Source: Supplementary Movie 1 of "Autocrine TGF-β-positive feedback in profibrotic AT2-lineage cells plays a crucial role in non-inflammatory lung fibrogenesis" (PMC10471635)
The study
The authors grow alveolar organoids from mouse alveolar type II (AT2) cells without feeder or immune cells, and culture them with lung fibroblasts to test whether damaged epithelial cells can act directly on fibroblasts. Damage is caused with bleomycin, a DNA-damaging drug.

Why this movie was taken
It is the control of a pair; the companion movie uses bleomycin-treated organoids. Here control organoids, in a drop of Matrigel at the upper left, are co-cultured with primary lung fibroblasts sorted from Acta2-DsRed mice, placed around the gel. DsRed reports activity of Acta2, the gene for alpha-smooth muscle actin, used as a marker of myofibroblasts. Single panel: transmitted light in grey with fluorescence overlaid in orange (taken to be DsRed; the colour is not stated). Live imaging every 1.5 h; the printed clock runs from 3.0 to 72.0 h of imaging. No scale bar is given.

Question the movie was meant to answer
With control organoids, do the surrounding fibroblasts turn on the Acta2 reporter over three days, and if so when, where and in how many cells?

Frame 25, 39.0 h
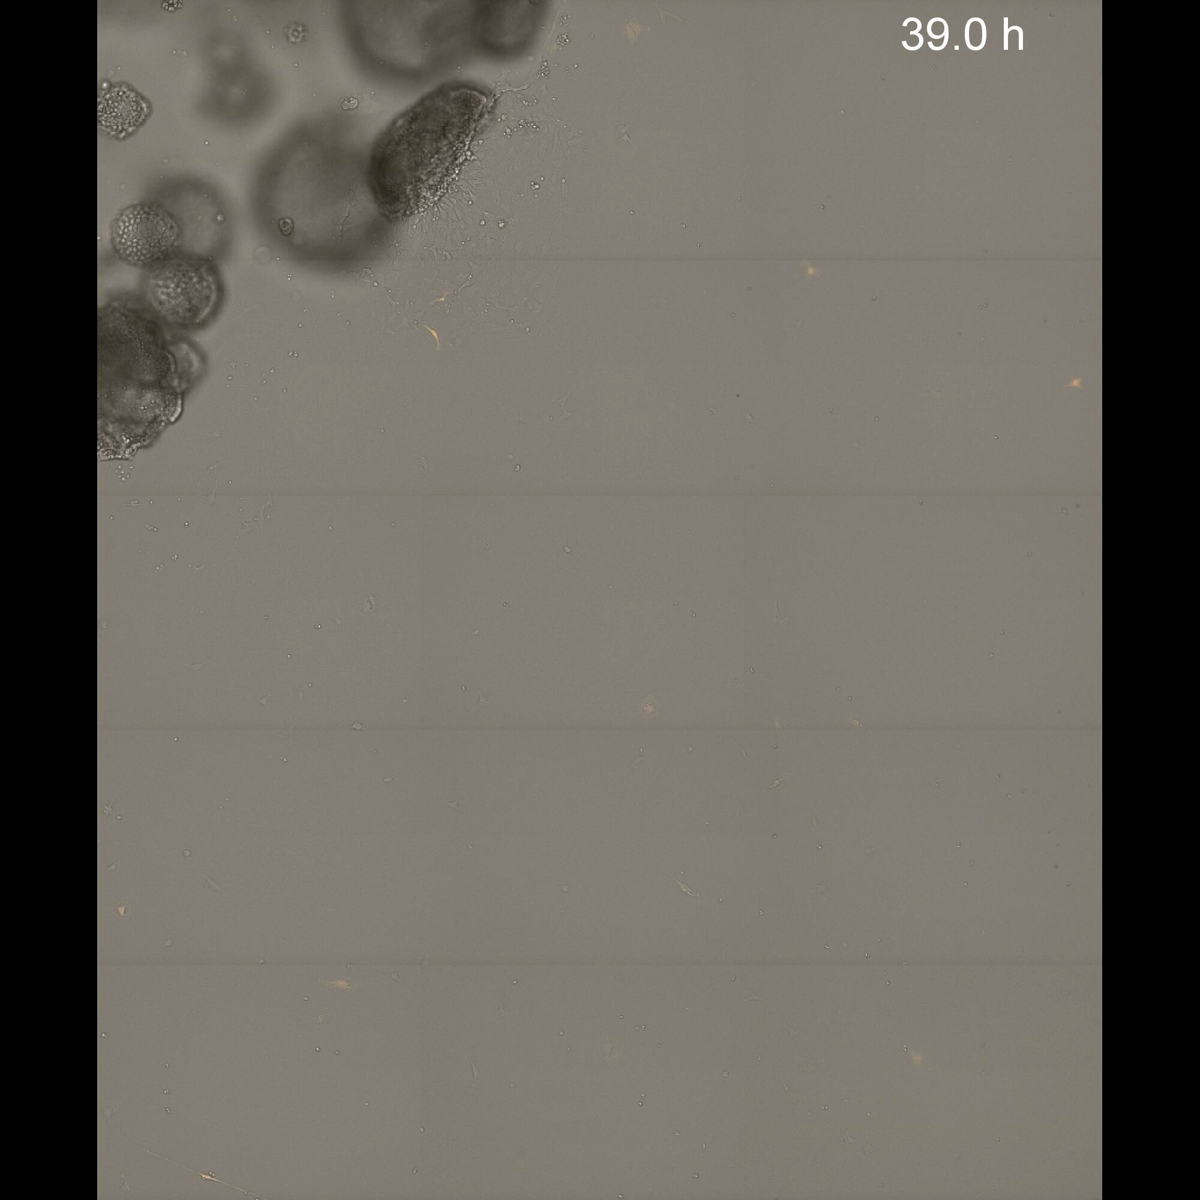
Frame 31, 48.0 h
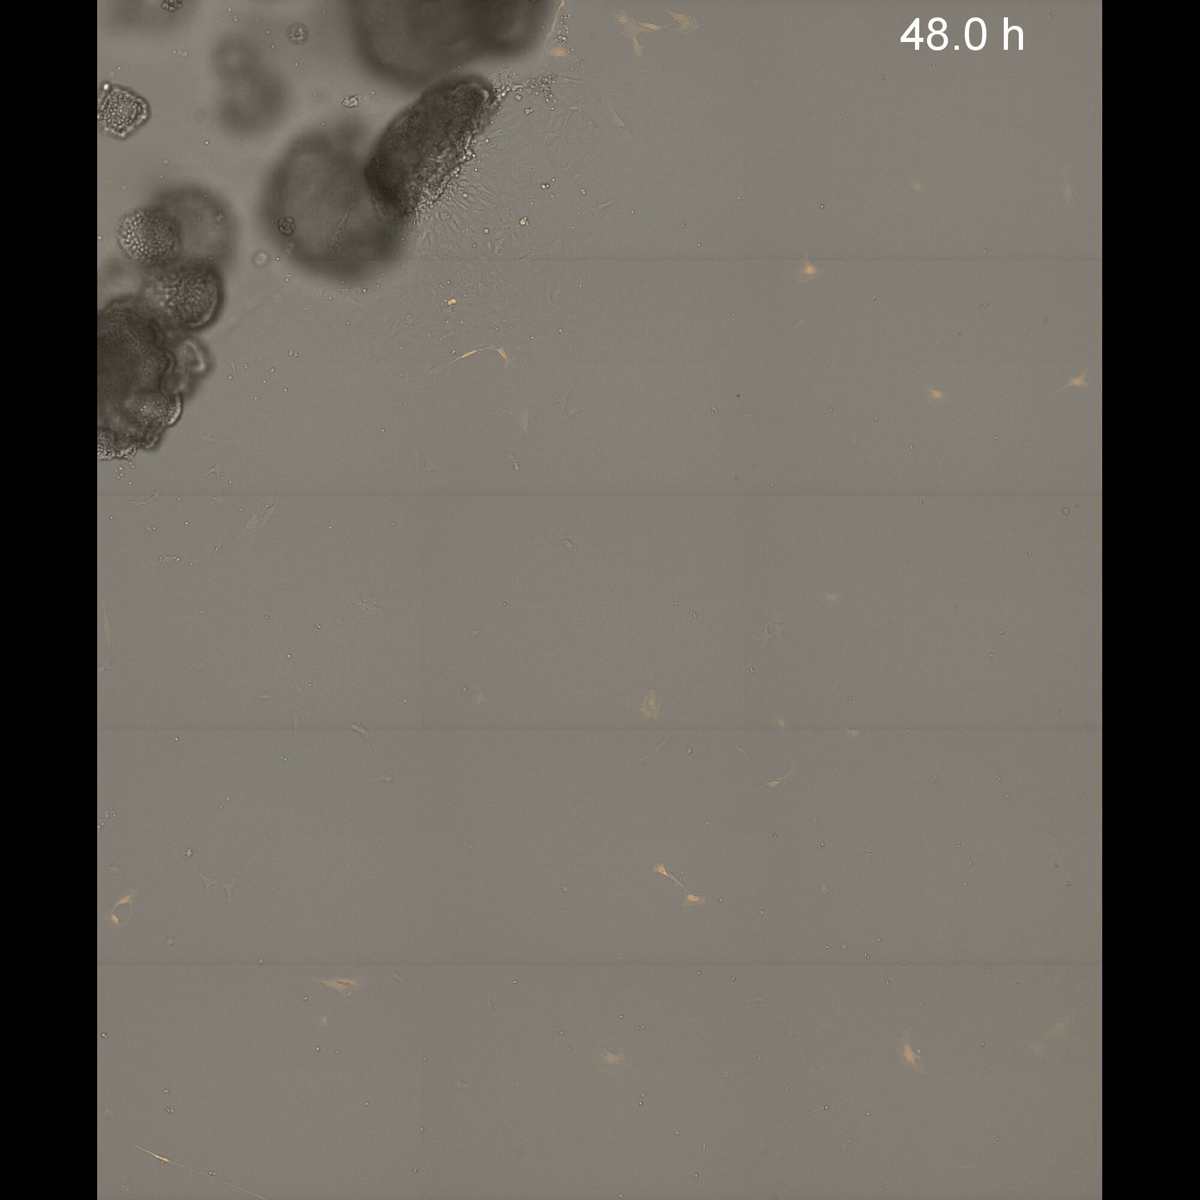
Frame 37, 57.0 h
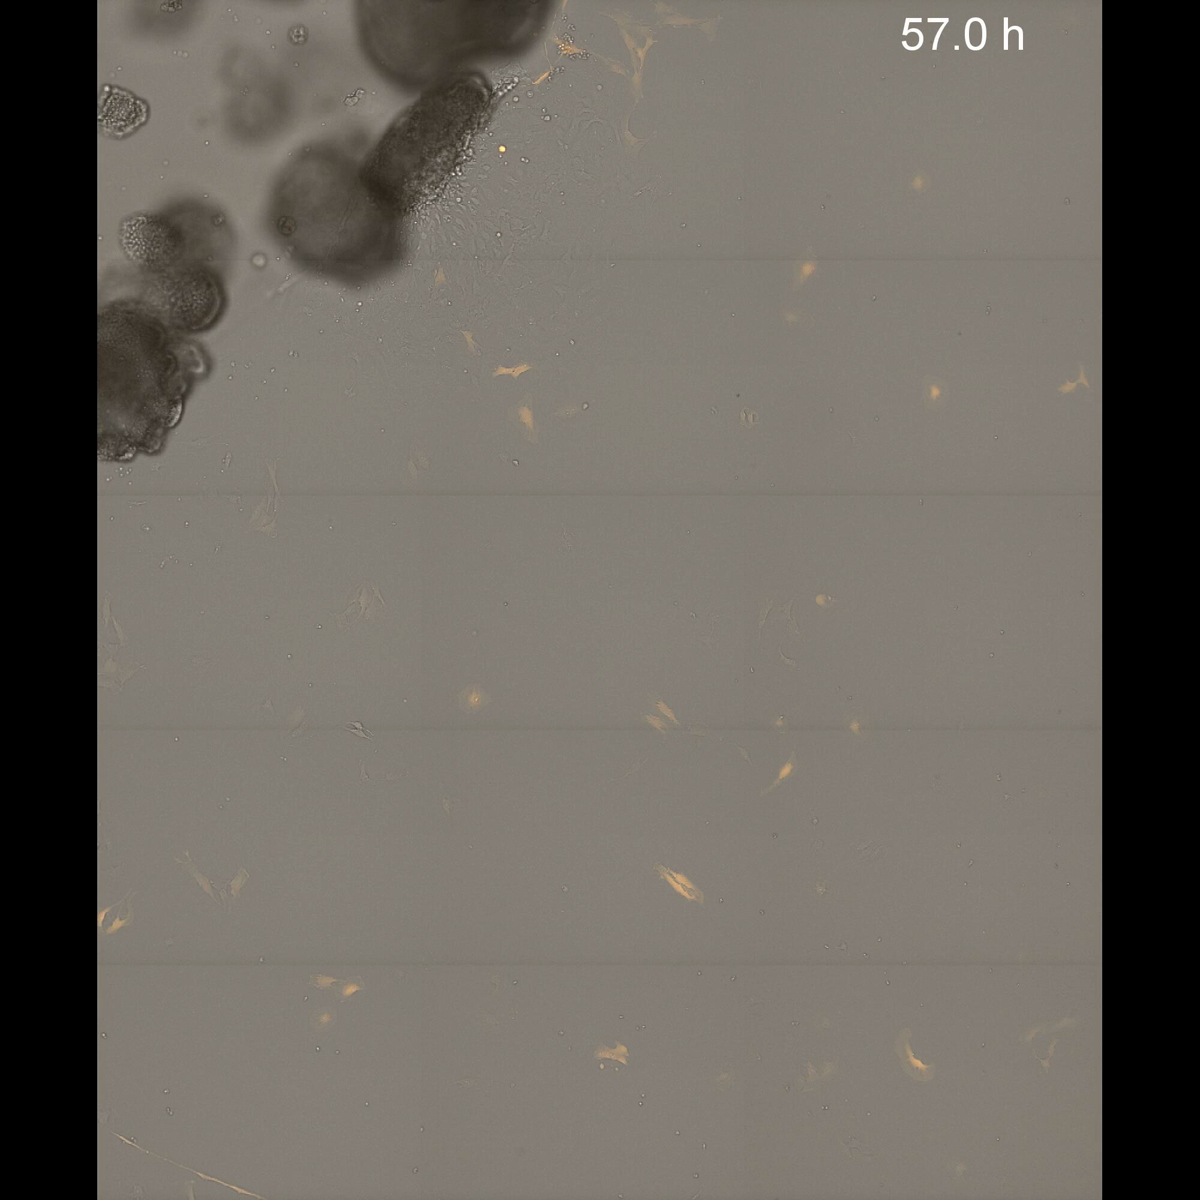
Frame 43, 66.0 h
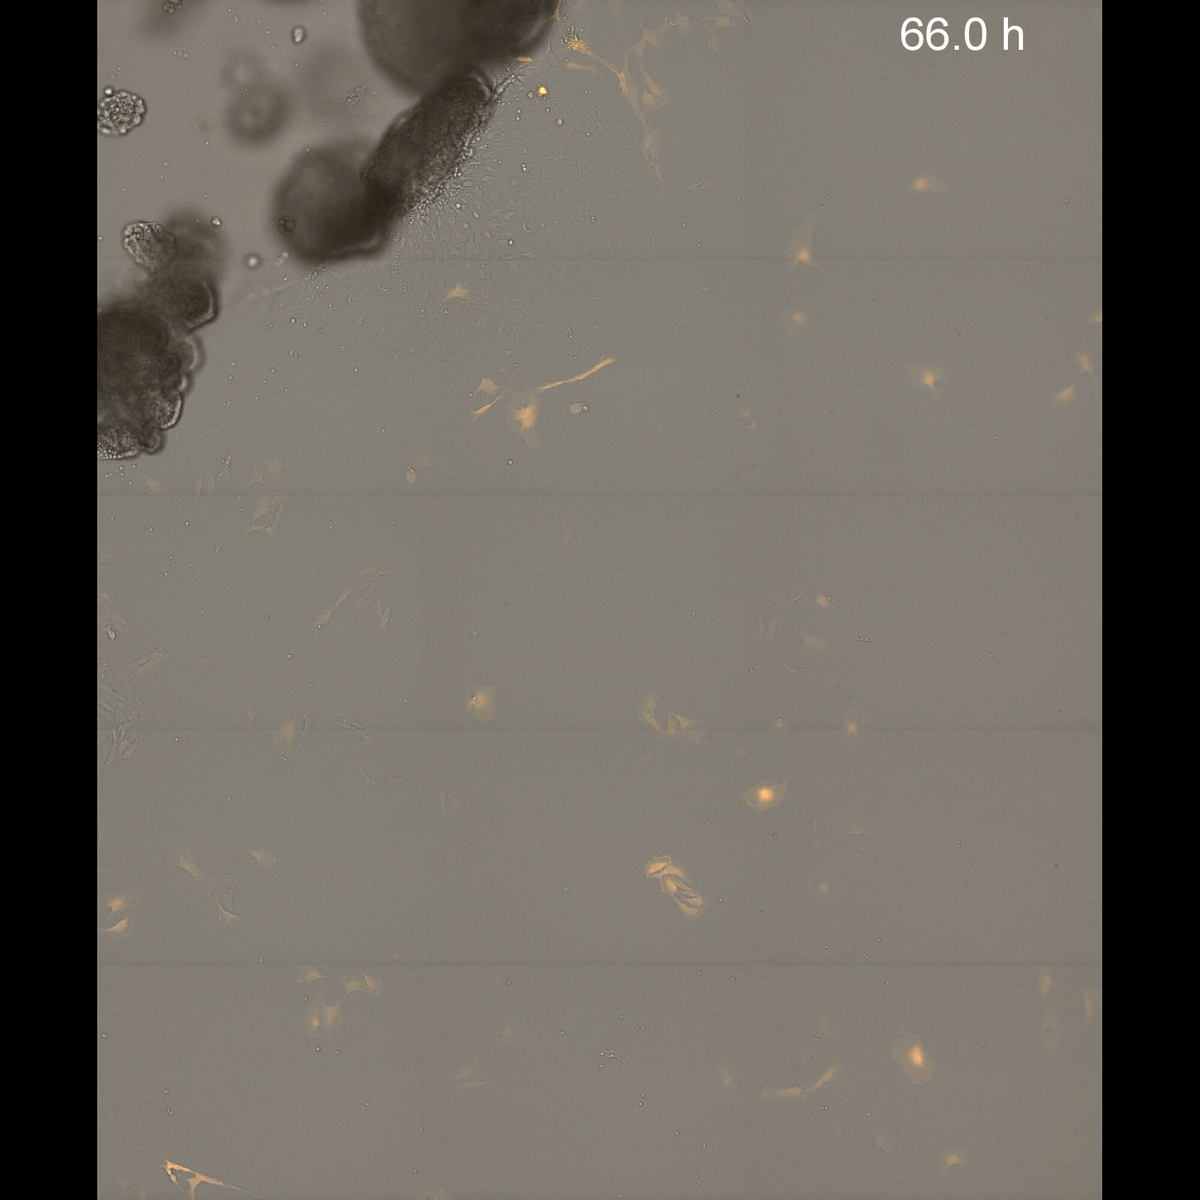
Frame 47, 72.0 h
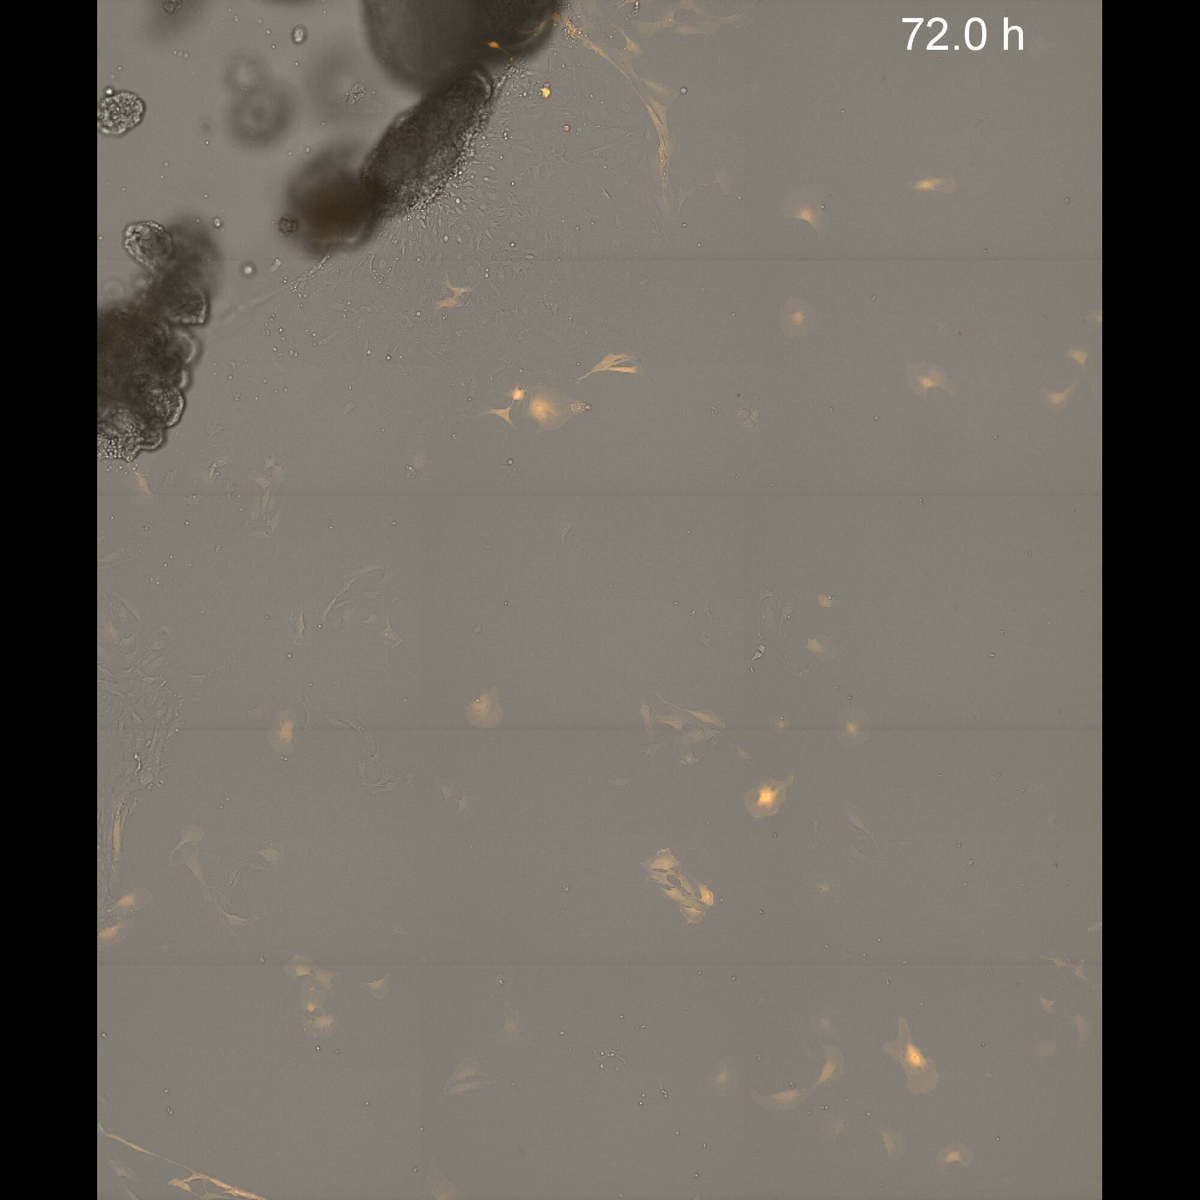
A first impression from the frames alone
Strongly Acta2-positive fibroblasts divide repeatedly, with about 15-16.5 h between roundings in two separate lineages. Seen: the ex-apron cell is compact and two-lobed at 43.5 h, and a descendant is again compact and very bright at 60 h. The distant cell is compact at 45 h, becomes a linked pair, and one end rounds up at 60 h. Both are already among the brightest cells. Established: myofibroblast conversion is often treated as accompanied by reduced proliferation, although cultured Acta2-positive cells can divide. Inference: the brightest cells in this control may be the fastest cyclers, so a few early-activating clones could supply much of the final positive population. The near-coincident second roundings may be chance, or a shared trigger such as a growth factor in the medium. Overlapping daughters and the 1.5 h interval limit lineage certainty.

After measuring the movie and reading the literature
Some lung cells keep dividing while reporter-lit
In one control culture, five lung fibroblasts that had switched on a scar-cell reporter clearly split into two lit cells, and three families did so or probably did so twice, but most lit cells that could be followed did not divide again and no comparison with unlit cells was possible.

What could not be tested comes first. Whether reporter-lit fibroblasts divide faster than unlit ones needs timed divisions of unlit cells; I looked in three regions and could not resolve any. That part of the first reader's inference stays open.

What is seen is simpler. In this control movie five lit fibroblasts clearly split into two lit daughters, and four more probably do. The two named families are among them. The former apron cell rounds at 43.5 h, gives two lit daughters, and one of the overlapping pair rounds at 60 h, after which at least three lit cells are present. The distant spindle rounds at 45 h, its lit daughters separate, and a cell at the lower end rounds at 60 h and the cluster gains a cell. Overlap in the first and an initially unlit companion in the second mean that direct descent is likely, not proven.

The narrow 15 to 16.5 h interval is two picked examples. A third family divides at 48 and 70.5 h, 22.5 h apart, and a fourth family's daughters do not divide again in the remaining 22.5 h.

Following the lit cells present at 51 h gives a denominator. Of 19 cells or groups, two divide afterwards, ten do not, one dies and six cannot be resolved. Division of lit cells is therefore real but limited here. Brightness evidence is mixed: the two dividing groups had the highest pixel values at 51 h, which favours the first reader, but they were chosen for brightness and already contained overlapping daughters; the next two in rank never divide, a dim cell does, and two cells that brighten for about 25 h end among the brightest undivided. The named families hold at most about a fifth of final lit area.

The bleomycin movie has two clear divisions of lit cells, no repeat, and one rounded cell that dies.

The paper never describes these divisions. A reviewer asked whether lit area might be proliferation; the authors answered with end-point counts, unchanged with bleomycin (Figs 2b, 3f) and modestly higher with TGF-beta-treated organoids (Supplementary Fig. 7a). Published work already shows proliferating actin-positive lung myofibroblasts and clonal growth of differentiated fibrotic fibroblasts (PMC10987733, PMC12685133).

Commitment: ordinary division of a minority of lit fibroblasts, daughters probably inheriting the long-lived reporter. It is a caveat for reading lit area as new differentiation in this assay, not a new principle.

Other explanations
1. Brightest cells are the fastest cyclers and a few clones dominate. For: at frame 33 A and B have the highest pixel peaks (70, 65), and they are the only 2 dividers of 12 resolvable surviving groups in the cohort; by rank alone chance is 1 in 66, but they were picked for brightness, already contained overlapping daughters, and the test is post hoc. Against: ranks 3 and 4 (x919 y1061, x807 y268) do not divide; the dim third-lineage daughter (peak 26) does; a barely lit cell probably divides at frame 34; by frame 47 two non-dividers (peaks 141, 136) are among the brightest; A plus B hold at most about 20% of area. Probability 0.1, mostly for a weak link in either direction (recently divided, compact cells look brighter).
2. Shared trigger for the second roundings. For: 2 of 2 at frame 39. Against: first roundings were one frame apart; the other clear divisions are at 31, 32, 46. Under an assumed cycle of 12 frames, s.d. 2.5, same frame 11%, within one frame 32%. Probability 0.05.
3. At least one second rounding is contraction, overlap or death. For: 1 contraction in A (frame 34), 1 death in each movie. Against: more lit bodies and no debris follow. Probability 0.15.
4. At least one second rounding is by a companion or neighbour. For: B's companion, A's overlap. Against: isolated clusters. Probability 0.25.
5. Display artefact. Against: grey-image shape changes too. Probability 0.01.

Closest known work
Nearest: PMC12685133 (opened, passages): lung alveolar fibroblasts can differentiate into Cthrc1+ fibrotic fibroblasts and then proliferate and expand clonally in vivo. Same: division after differentiation. Differs: Cthrc1, fixed tissue, no cycle times.
PMC10987733 (opened, passages): 30% of SMA+ lung myofibroblasts Ki67+ at P5.5; cites earlier work that differentiated myofibroblasts proliferate in bleomycin fibrosis and that SMA and Ki67 correlate. But redifferentiated SMA+ cells under hypoxia essentially did not proliferate.
PMC2799395 (opened, abstract passages): Ki67 in aSMA+ neonatal mouse lung fibroblasts, age-dependent.
PMC7582034 (opened, passages): live Acta2-BFP line, no division tracking in passages read.
Left as new: only direct live examples and three interval values in one untreated co-culture.

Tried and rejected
A check failed (missing module). A common 15-16.5 h cycle: rejected by 22.5 h and >22.5 h. 'Brightest cycle fastest': mixed evidence, not supported. Synchrony: unremarkable by an assumed-parameter simulation. Unlit-cell comparison: tried, not measurable. No division rate is given, since the detector misses events near bright neighbours (B, frame 39) and 6 of 19 groups are unresolved. Rounding at x517 y393, frame 47, cannot be assigned to A or to a neighbouring apron cell. In the first version I called the two non-dividing cells the brightest at the end; they are among the brightest, other frame-47 peaks (rounding cells, debris near the gel) are higher. I also omitted that A and B were the brightest at frame 33.

